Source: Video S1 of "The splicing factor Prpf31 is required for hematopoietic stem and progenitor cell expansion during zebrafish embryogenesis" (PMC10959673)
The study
The authors use a CRISPR/Cas9 prpf31 knockout zebrafish line to ask whether this general pre-mRNA splicing factor has a role in making blood cells in the embryo. They compare knockout embryos with wild-type siblings (prpf31+/+ embryos from the same kind of heterozygous cross) by in situ hybridization, cell staining and live imaging.

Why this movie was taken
It is the sibling (control) recording of blood circulation at 36 hours postfertilization, to be compared with a matching recording of a knockout embryo at the same age. A whole live embryo is filmed in a single transmitted-light view on an Olympus BX53 microscope. There is no fluorescent marker or dye; circulation has to be judged from moving cells in the unlabelled image. No clock, scale bar or text label is visible in the two frames checked, and frame interval and playback speed are not stated. The identification rests on file order and the supplementary caption.

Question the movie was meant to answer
What does blood circulation look like in a sibling embryo at 36 hours postfertilization, as a reference for the knockout?

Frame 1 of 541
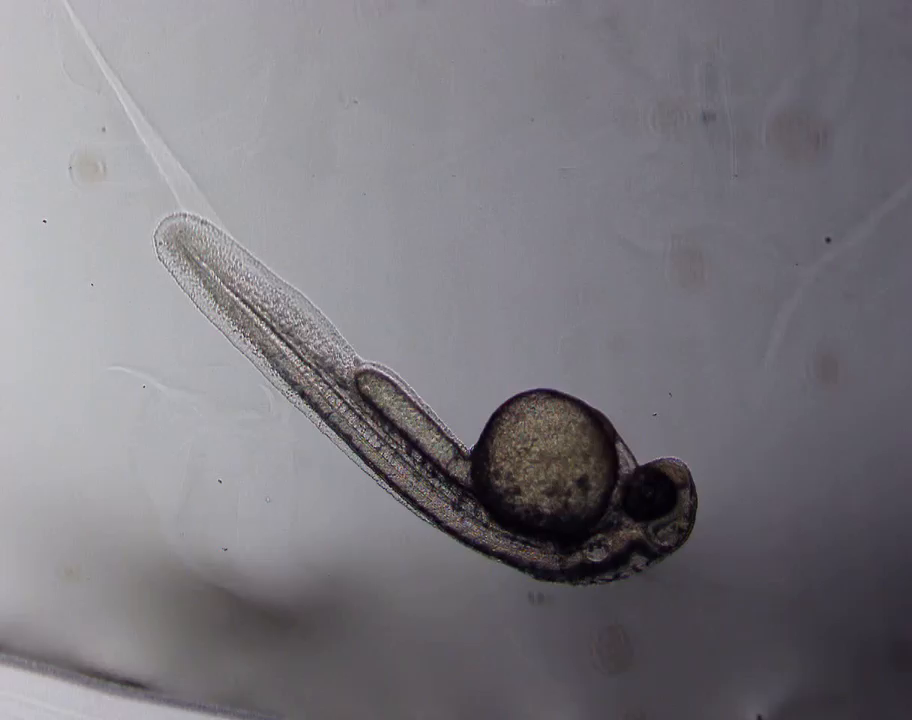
The embryo is at the stage when a young, closed circulation carries its first blood cells. In zebrafish generally, primitive red cells arise in the intermediate cell mass and enter circulation at about 24 to 26 hours. The heart drives them through the dorsal aorta into the tail, and they return by the caudal and cardinal veins and across the yolk to the heart's inflow. By 36 hours the first blood stem cells are also beginning to emerge from the floor of the aorta. Prpf31 helps assemble the U4/U6·U5 tri-snRNP of the spliceosome, so its loss could impair the many transcripts that blood progenitors need as they multiply and mature. This sibling shows the circulation against which the knockout will be judged.

The body plan looks intact and suits the stated age: the eye is darkly pigmented, melanophores dot the trunk and yolk, the notochord runs into a tail edged by fin fold, and the yolk ball and its extension still hold ample food. The heart should lie in the pale gap between yolk and head, and the main vessels beneath the notochord. A single unlabelled frame cannot show a heartbeat or moving cells at this magnification, so whether blood is flowing remains to be seen.

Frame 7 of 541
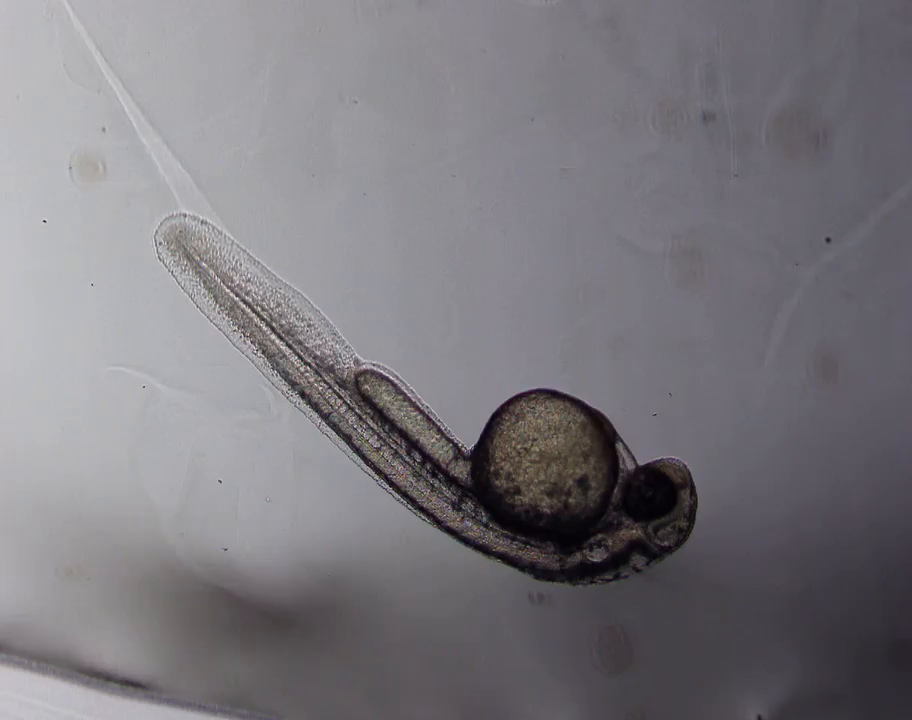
The embryo's blood is already circulating. Along the trunk and tail, just below the notochord, the fine dark grain in the aorta and caudal artery shifts tailward with each new image, while the grain in the venous plexus ventral to it shifts headward. The two neighbouring streams run opposite ways, as outflow and return should, so the grain is most probably red cells seen by their absorption and refraction. Compression flicker would not reverse direction between two vessels.

The arterial stream slows slightly over these frames, probably the ebb between two heartbeats. In the pale space between yolk and head the heart tissue is moving, at first mostly in the limb beside the ventral yolk, which should be the inflow end. The body wall does not move, so none of this comes from the embryo shifting. At 36 hours zebrafish have largely outgrown the spontaneous coiling of the first day; this one may be resting or anaesthetised.

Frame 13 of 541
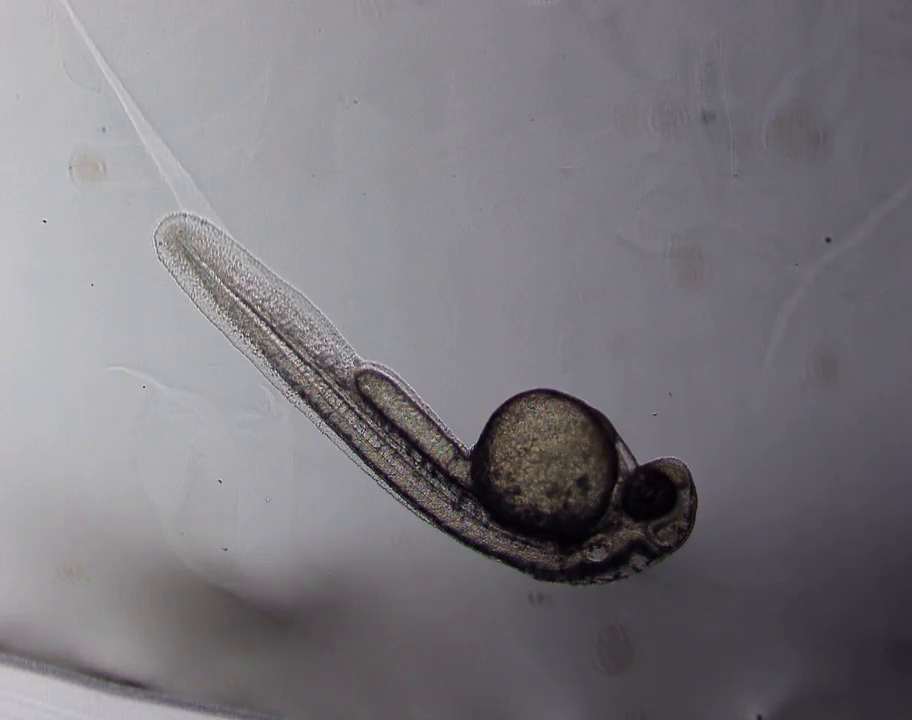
The circulation reaches its slowest point in the beat. Red cells in the aorta and caudal artery still creep tailward, and those in the venous plexus headward, but both streams lose speed toward the end of these frames. The stretched artery wall and the cells already in motion probably keep blood going forward while little is being ejected.

The heart is not idle meanwhile. Motion fades in the limb beside the ventral yolk and grows in the deeper limb toward the trunk. That order fits a contraction passing from atrium to ventricle, although the limbs cannot be identified with certainty here. In the tail, the caudal artery turns back about three-fifths of the way from the end of the yolk extension to the tail tip, and the blood returns through parallel channels of the venous plexus. In zebrafish generally this plexus forms by sprouting from the vein and is a primitive network by 32 to 36 hours (PMC10706262); it will later receive blood stem cells from the aorta. The body wall stays still.

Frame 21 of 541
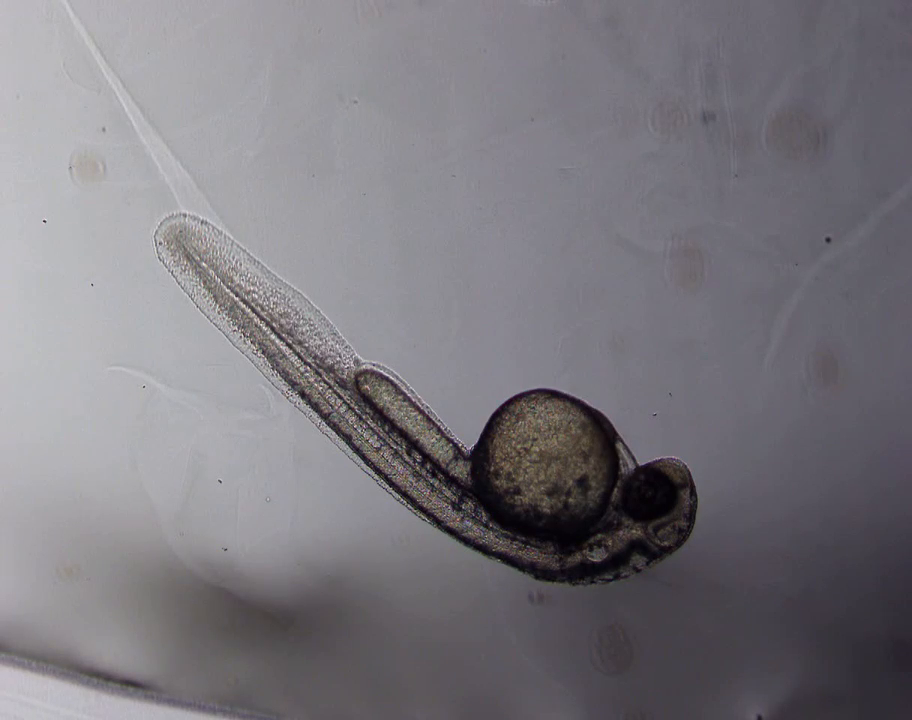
The heart drives a pulse of blood into the tail. Just after motion peaks in its deeper limb, the red cells in the aorta and caudal artery speed up several-fold toward the tail, too fast to follow one by one, so the peak speed is approximate. The headward stream in the venous plexus also speeds up, but by less and slightly later. The artery receives each ejection directly; the pulse then spreads through the turn and the plexus's parallel channels, which should damp it. The order of heart motion, arterial surge and venous rise is what a working pump feeding a closed loop would give.

The space between yolk and head stays narrow, with no balloon of fluid. In zebrafish whose heart cannot contract, fluid around the heart was described as significant at about 72 hours (PMC6918781), so its absence at 36 hours adds little. The visible flow is far better evidence that the heart works.

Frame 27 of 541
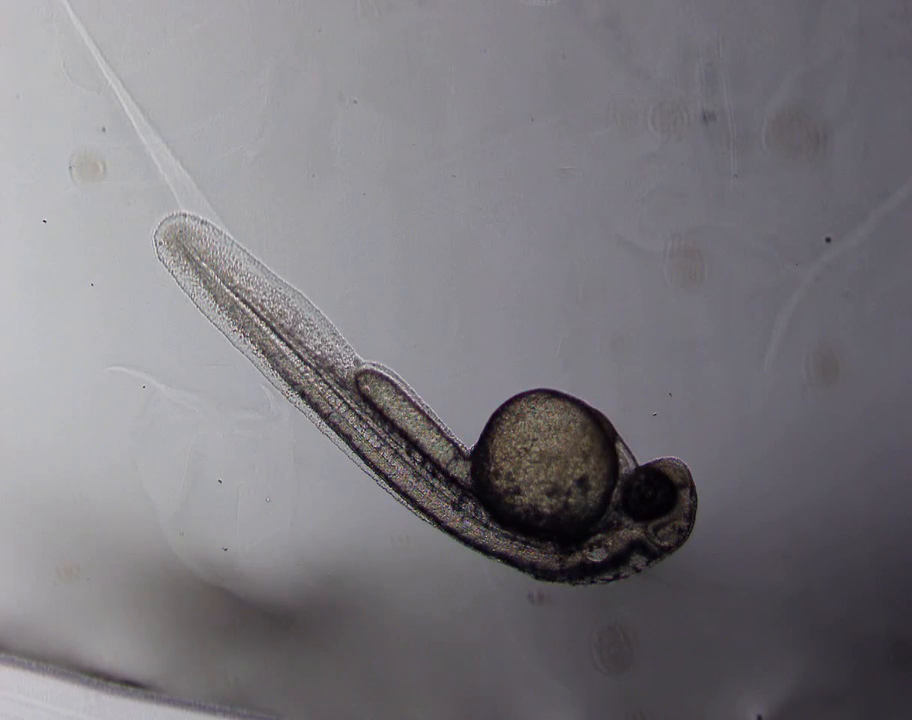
The pulse dies away and the next beat begins. In the aorta and caudal artery the red cells slow steadily from their surge but keep moving tailward, with no detectable backflow. In the venous plexus just ventral to them the cells keep moving headward and slow more gently. The two streams therefore differ in character as well as direction: arterial blood is strongly pulsed, venous blood smoother.

In the heart, the deeper limb has quietened and the limb beside the ventral yolk starts to move again, so a full beat takes roughly 24 frames. Zebrafish hearts at this age generally beat about two to three times a second, but without a frame interval the rate cannot be given in real time. The trunk and tail muscle stays relaxed and the yolk keeps its outline, so the moving grain belongs to the vessels and not to the body wall.

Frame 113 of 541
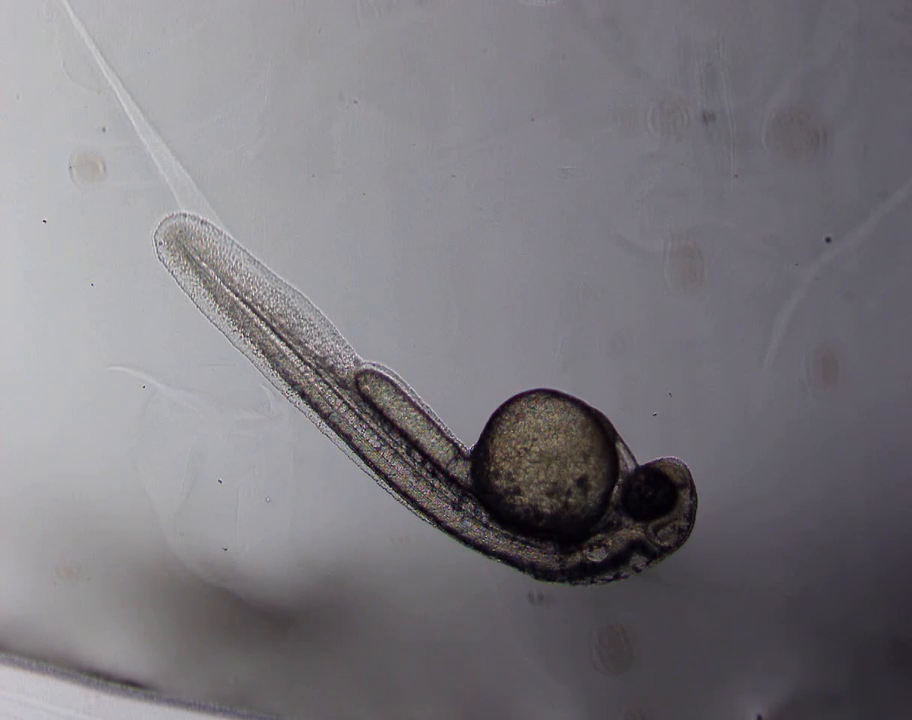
The embryo circulates blood steadily over several beats. The heart repeats its cycle every 24 to 26 frames, and each beat is followed by a tailward surge in the aorta and caudal artery that then slows, without reversing, until the next. Blood turns near the far end of the vessel loop and comes back headward through at least two channels of the venous plexus, where it moves more slowly than in the artery, as expected when one vessel's flow is shared among several.

Not every cell keeps pace. In the ventral channel of the plexus one dark cell barely advances while others stream past it. It may be a white cell rolling along the wall or a red cell held at a branch; its identity cannot be told without a label. The tissue as a whole becomes neither fuller nor paler, so outflow and return appear balanced and no blood pools. The body wall makes no bend, and the space around the heart stays narrow.

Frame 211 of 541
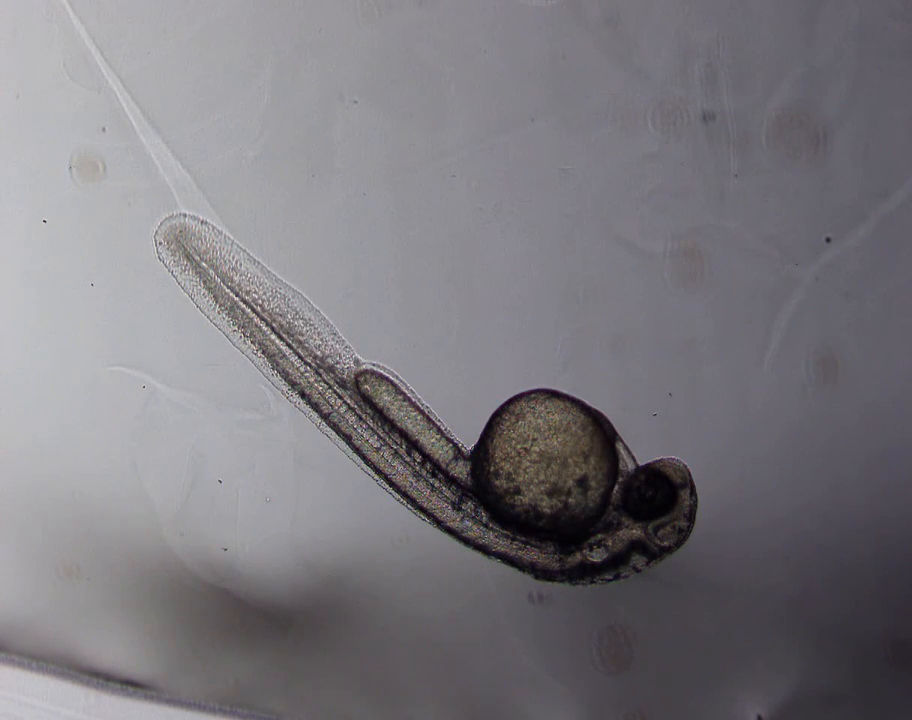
The circulation holds its rhythm. Four more arterial surges run tailward, each following a heartbeat, while the venous plexus returns cells headward with a weaker pulse. The space around the heart stays narrow, and the plexus is neither fuller nor paler, so the heart is clearing what the veins bring back.

The fin fold gives an internal control. In zebrafish at this age it is a thin double sheet of epidermis with no blood vessels, and here its grain changes only about a fifth to a sixth as much as the grain in the artery and plexus. The trunk muscle beside the vessels is similarly quiet. The movement is therefore confined to channels where blood should run, and it has direction there, so it can be assigned to passing blood cells. Beyond the turn of the artery, the tail tip shows no moving stream; at this stage the perfused loop evidently stops short of it.

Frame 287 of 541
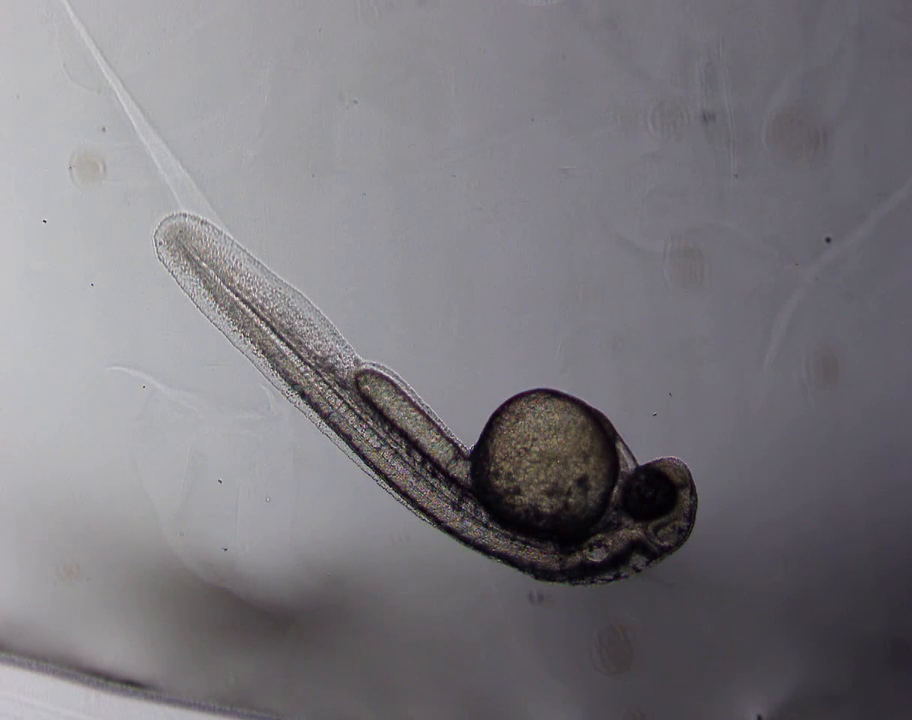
The last part of the loop, the return over the yolk, can also be seen. Along the headward side of the yolk ball a broad band of fine grain drifts from the dorsal side of the yolk toward its ventral side and forward to the heart, while the yolk granules behind it stay still. Its place and direction fit the common cardinal vein, which in zebrafish at this age carries blood to the heart's inflow as a wide, thin sheet. The stream is slower and fainter than in the tail, as a broad channel over dense yolk would make it.

Elsewhere the system repeats itself. The heart keeps its rhythm, the caudal artery surges tailward after each beat, and the venous plexus runs headward. With artery, plexus and yolk return all moving in the expected directions, the sibling has a closed, working circulation that carries many cells. The body wall remains relaxed and the space around the heart narrow.

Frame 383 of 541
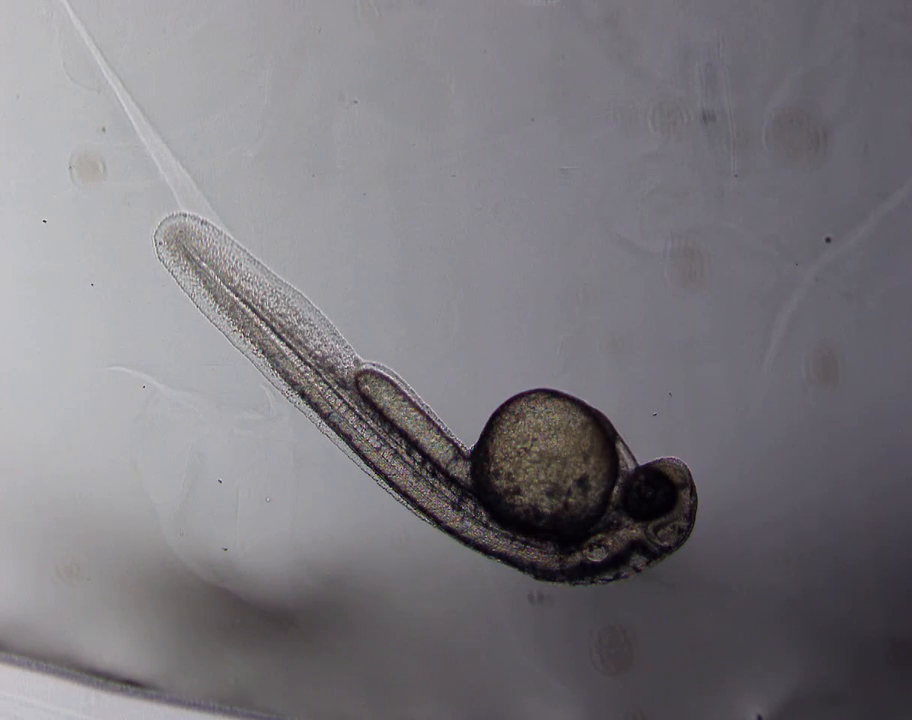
The circulation stays steady while the body does not change. Four more heartbeats follow one another at 24 to 25 frames, each pushing cells down the caudal artery; the speed at the surge is about six times that just before the next beat. Averaged over a beat, arterial cells advance roughly a sixth of the body length, and cells in the plexus about a quarter to a third of that distance. The artery therefore carries fast, pulsed flow, and the plexus turns it into a slower, smoother return.

The tail has not visibly lengthened, and the melanophores have not visibly spread. In zebrafish generally, growth and pigmentation at this age take hours to alter the body's outline, so the recording is short on a developmental scale. The body wall makes no bend, and the space around the heart is unchanged. For the comparison with the knockout, this stretch supports both a normal-looking body and a well-filled, regularly pumped circulation, though crowded cells cannot be counted one by one.

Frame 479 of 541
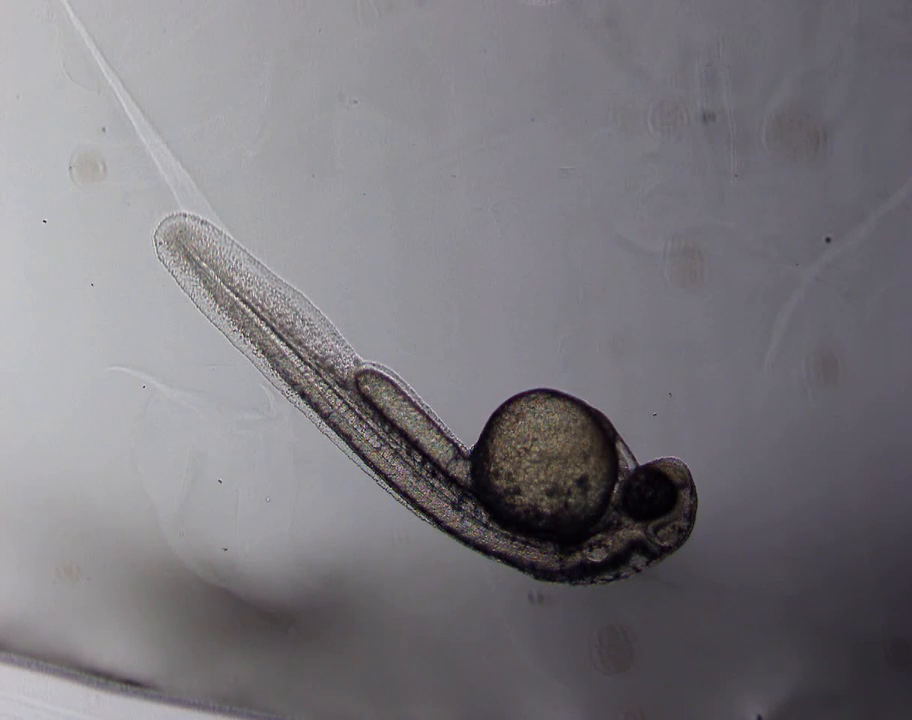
The embryo's blood keeps moving through a tail whose tissue stays in place. The caudal artery surges tailward after each beat, and cells return headward through the plexus channels, while the mesenchyme and other cells between and around the channels hold still. In zebrafish at this age the region around the caudal vein contains endothelium, mesenchyme and some blood cells outside the stream, so the granularity of a still image mixes fixed and moving cells. Only movement separates them, and a knockout could keep a similar-looking tail while having far fewer circulating cells.

In the ventral plexus channel two dark cells creep headward about ten times more slowly than the cells passing them. They may be white cells rolling on the vessel wall or red cells slowed near a branch; an unlabelled view cannot decide. The plexus is neither fuller nor paler, the space around the heart has not swollen, and the body wall makes no bend. Because flow is resolved here, its absence in an embryo filmed the same way would be informative.

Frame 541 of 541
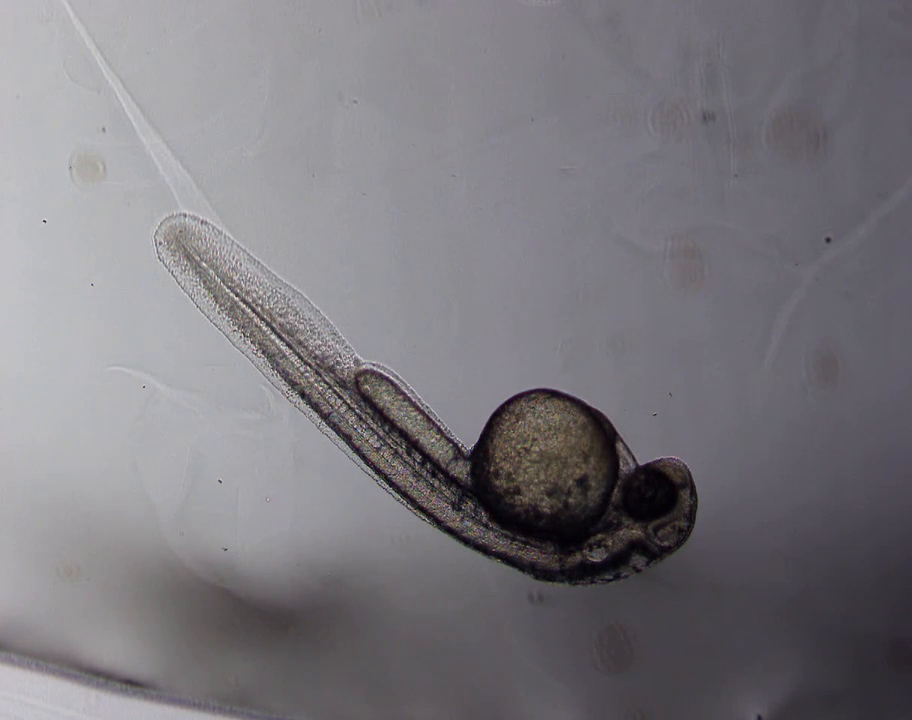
The embryo ends the recording with its circulation running as it began. The last heartbeats come at the same spacing, each sends a tailward surge down the caudal artery, the venous plexus returns cells headward, and the stream over the yolk still drains toward the heart. The body wall makes no bend, the space around the heart stays narrow, and the tissue below the notochord is neither fuller nor paler.

For the knockout comparison, two parts of circulation need separating. The heart and vessels move the plasma, while blood-forming tissue supplies the cells that make the movement visible in an unlabelled embryo. This sibling has both: a regular pump and vessels full of moving cells. An embryo with a good heartbeat but few red cells could look as though it had no flow, and so could one with plenty of cells but a weak heart. If Prpf31 loss mainly affects blood progenitors, the first would be expected. Telling them apart would need heartbeat and vessels read in the same recording, as they can be here, alongside the study's in situ hybridization and cell staining.

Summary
The heart of this 36-hour zebrafish drives a complete circulation from frame 1 to frame 541. It beats about 22 times, once every 24 to 25 frames, with no missed beat. Motion passes from the limb beside the ventral yolk to the deeper limb, probably atrium to ventricle, and a surge of red cells then runs tailward in the aorta and caudal artery. The surge is about six times faster than the flow just before the next beat, and it slows without detectable reversal. About three-fifths of the way from the end of the yolk extension to the tail tip, the blood turns back and runs headward through parallel channels of the venous plexus, more slowly and with a weaker pulse. A broad sheet over the front of the yolk carries blood ventrally and forward to the heart. The vessel-free fin fold and the trunk muscle show no such movement, the body wall never bends, no fluid gathers around the heart, and no blood pools in the tail. Without a frame interval, none of these times can be converted to seconds.

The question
The movie answers it well. In this sibling, arterial outflow, venous return in the tail and return over the yolk are all visible as directed streams, tied to a regular heartbeat, and the vessels carry many cells. It gives a reference for rhythm, route, direction and relative speed. It does not give a cell count or an absolute speed. The comparison needs care: in the file supplied as the 36-hour knockout, pigment spots, yolk grain and even floating debris match this recording after a small shift, and the heart has the same period in frames. It is very probably the same embryo filmed again, so that pair cannot show a difference. The 3-day pair does differ: the sibling has clear streams in its vessels, while in the knockout the heart region still moves rhythmically but no streams can be detected. Each of these is a single recording.

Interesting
First, the heartbeat is very even, varying by less than one frame in about 25. This could mean that the pacemaker is already stable; I am confident of the regularity. The picture changes only at every second frame, so a beat spans about 12 distinct images. At two to three beats per second that would mean roughly 25 to 37 images per second. The original frame interval would test this.

Second, heart motion is staggered along its length, the deeper limb following the ventral one by about a quarter to a third of a beat. In zebrafish at 20 to 30 hours a wave of contraction runs from atrium to ventricle (PMC3751826), and this delay could be its later, more chambered form. I am fairly sure of the delay but less sure which limb is which. Close-up imaging with labelled heart muscle would decide.

Third, a few dark cells in the venous plexus creep about ten times more slowly than the stream around them. They could be white cells rolling on the wall or red cells delayed near branches. I am sure that they lag, not what they are; imaging with separate red-cell and white-cell reporters would tell.

